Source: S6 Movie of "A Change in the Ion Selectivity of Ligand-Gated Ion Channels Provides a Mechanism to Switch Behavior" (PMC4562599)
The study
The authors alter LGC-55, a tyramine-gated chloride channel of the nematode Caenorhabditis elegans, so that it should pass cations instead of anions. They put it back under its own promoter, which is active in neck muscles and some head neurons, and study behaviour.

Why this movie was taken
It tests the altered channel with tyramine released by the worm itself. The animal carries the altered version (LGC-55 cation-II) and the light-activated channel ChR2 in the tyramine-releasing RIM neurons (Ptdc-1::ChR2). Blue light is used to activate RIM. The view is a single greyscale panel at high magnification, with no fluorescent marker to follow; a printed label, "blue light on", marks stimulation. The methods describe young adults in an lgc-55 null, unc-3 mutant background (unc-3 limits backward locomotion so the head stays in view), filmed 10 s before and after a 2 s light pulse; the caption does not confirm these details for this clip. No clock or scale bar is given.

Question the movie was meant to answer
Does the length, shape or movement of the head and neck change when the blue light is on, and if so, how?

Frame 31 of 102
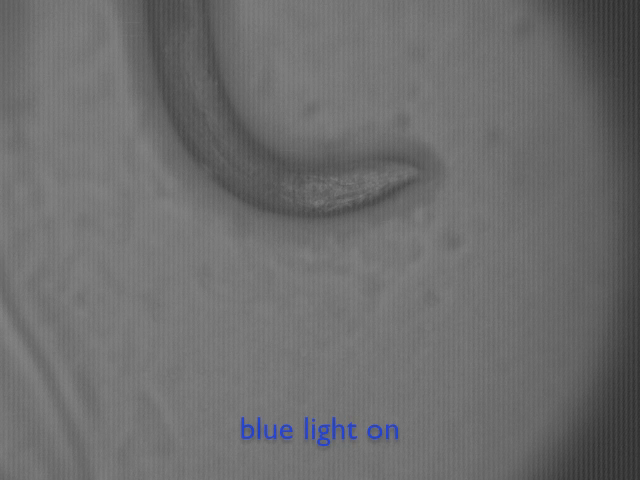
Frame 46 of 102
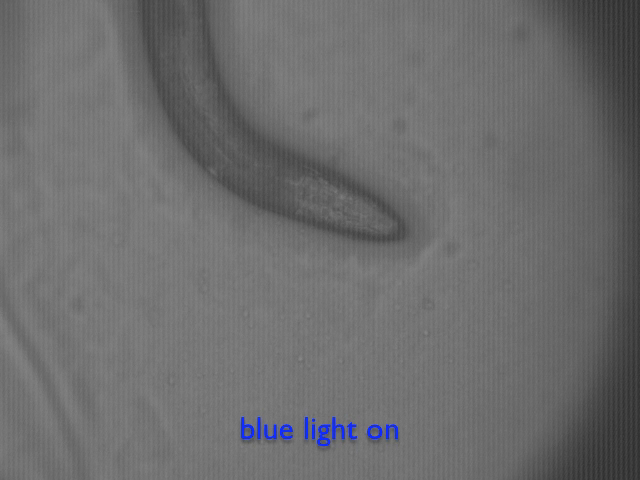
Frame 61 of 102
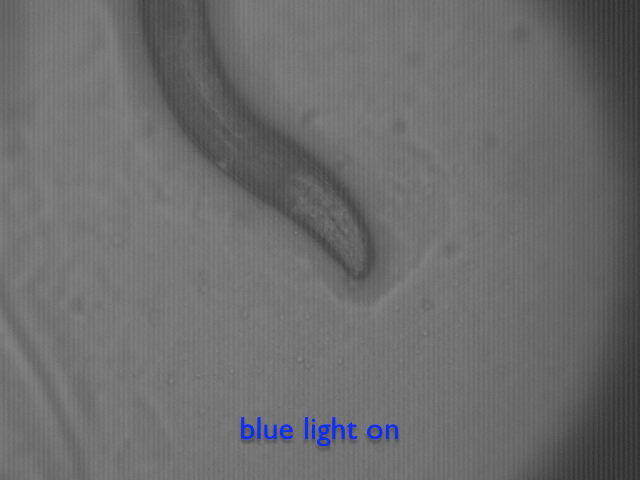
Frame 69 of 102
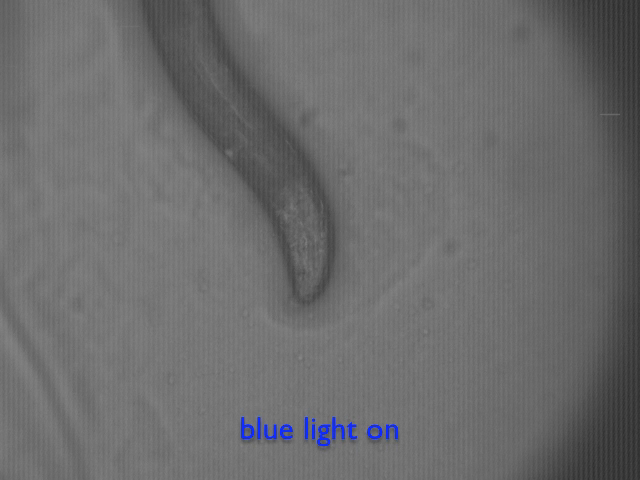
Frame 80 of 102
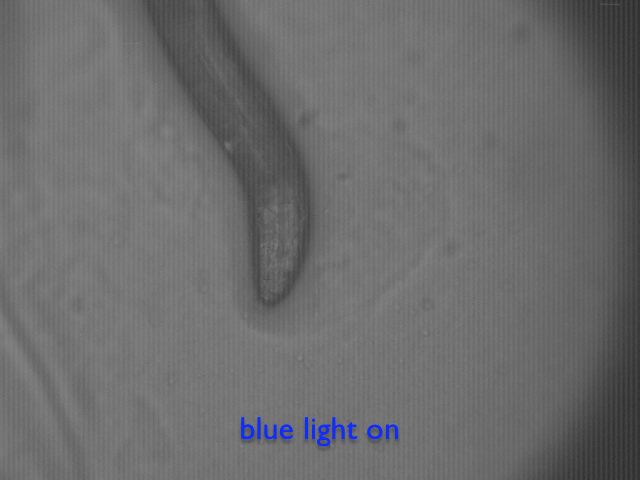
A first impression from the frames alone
Shortening under light seems confined to the pharyngeal head, not the neck just behind it. Seen: between about frames 37 and 46 the nose draws back and the head changes from a slender taper to a blunt cone, while the distance from the bright neck spot to the rear of the pale region stays about the same or grows slightly. By eye, the pale region therefore loses a clearly larger fraction of its length than the whole spot-to-nose distance does. The early loss occurs while the head is nearly straight, so bending does not explain it. Inference: LGC-55 cation-II drive may be strongest in the most anterior muscles, or excited head neurons may recruit only those muscles. The pharynx is anchored at the mouth, so it would also have to compress, fold or slide back. The rear edge of the pale region is blurred and may shift with focus or tilt.

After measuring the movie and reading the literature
Worm's throat region shortens most under light
In one worm carrying the altered channel, blue light that makes it release tyramine shortens the part of the head holding the pharynx (the feeding tube) by about 13 to 20 percent, while the stretch just behind it changes by an amount close to measurement error; the first of these lengths is the one the authors plotted.

What cannot be tested comes first: the movie has no muscle marker, and the regional pattern rests on one cation-II animal. The other two cation-II movies are too small to divide the head.

In that animal the head does shorten, and unevenly. Illumination rises at frame 24. The nose then draws back and the slender taper becomes a blunt cone. Along the straightened midline, nose to bright neck spot falls from 206 px at frame 35 to 178 at frame 80, and the rear of the pale region moves from 138 to 115 px from the nose. Texture followed without using that edge gives a loss of 13% in the pharyngeal region and 2-6% in the neck up to the spot; from just before light the first figure is about 20%. The same tracker told synthetic head-only, neck-only and uniform shortening apart. In the anion control, 1 of 1 animal, the head lengthens by 2-6%.

Several results weaken 'confined'. The neck widens too. Tissue behind the spot gave -6 to -13%, but the control drifts up to -8% there, so I claim nothing for it. A plain half-brightness edge reverses the answer. Part of the pale-edge loss, 159 to 151 px, precedes the light. Head volume is conserved by one estimate and falls 11% by another, so tilt is unlikely given the widening but not excluded.

The biology is expected. The authors' 'neck' is nose to rear of pharynx, exactly this region, and Fig 6D plots a fall of about 24 um under light that is lost without tyramine. Their drawing puts the LGC-55 muscles beside the rear half of the pharynx and slightly beyond. An earlier paper places lgc-55 in muscle rows three and four and a different tyramine receptor in rows one and two, which argues against strongest direct drive in the most anterior muscles. Excited head motor neurons may add to it; that is untested.

What is left as new is only the comparison with the stretch behind the pharynx, and the inference that the pharynx is squeezed as a passenger. A 5 px slip between interior texture and spot warns that internal landmarks are not body-wall strain. I rate this as the paper's own result in slightly finer detail, of low interest.

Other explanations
1. Head motor neurons RMD/SMD, which express LGC-55, drive head and neck muscles: likely contributor, about 12% as main cause. For: in the circuit. Not separable here.
2. Nose tilt or focus: about 8% as main cause. For: rim darkens, nose blurs, mask volume falls 11%. Against: the head widens about 16% by rim width, which tilt alone does not give; rim volume is unchanged.
3. Drive strongest in the MOST anterior muscles (first reader): about 6%. For: the nose blunts. Against: rows 1-2 are reported distinct from the lgc-55 muscles and are undrawn in the schematic's blue.
4. Pharynx slides against the body wall, so internal landmarks misreport wall strain: about 4% as main cause, likely a small correction. For: interior texture at spot level moved 23 px against 28 px for the spot. Against: slip is small beside the loss.

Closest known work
Nearest: PMC4562599 (source, opened): same genotype and same nose-to-bulb shortening. Left as new: only the comparison with the stretch behind the pharynx, in one animal.
PMC3614513 (opened, passages): lgc-55 in neck muscles of rows 3 and 4, distinct from ser-2 in rows 1 and 2; anatomical cause, no shortening map.
PMC4731793 (opened, passages): optogenetic contraction scored as whole-body projected area; no regional strain in the passages read.
PMC1904197 (opened, passages): pharynx twisting; no axial compression by body-wall muscle in the passages read.
The original LGC-55 study (ref 19) was not found by search and not read.

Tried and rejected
Half-level pale edge over a wide strip: two-step edge, gave the opposite answer. Block matching including rims: dominated by the rim pattern. Strain WITHIN the pharynx: inner points drift and strips disagree, no claim. Volume as a test of tilt: two estimates disagree. Control tracking from frame 24: nose jumps of 9 px, so frames 35 or 39 onward were used. S2 and S4 as repeats: magnification too low. Bright spot as a pre-light marker: contrast 2-4 before frame 24, 9-15 after, so texture was used earlier.

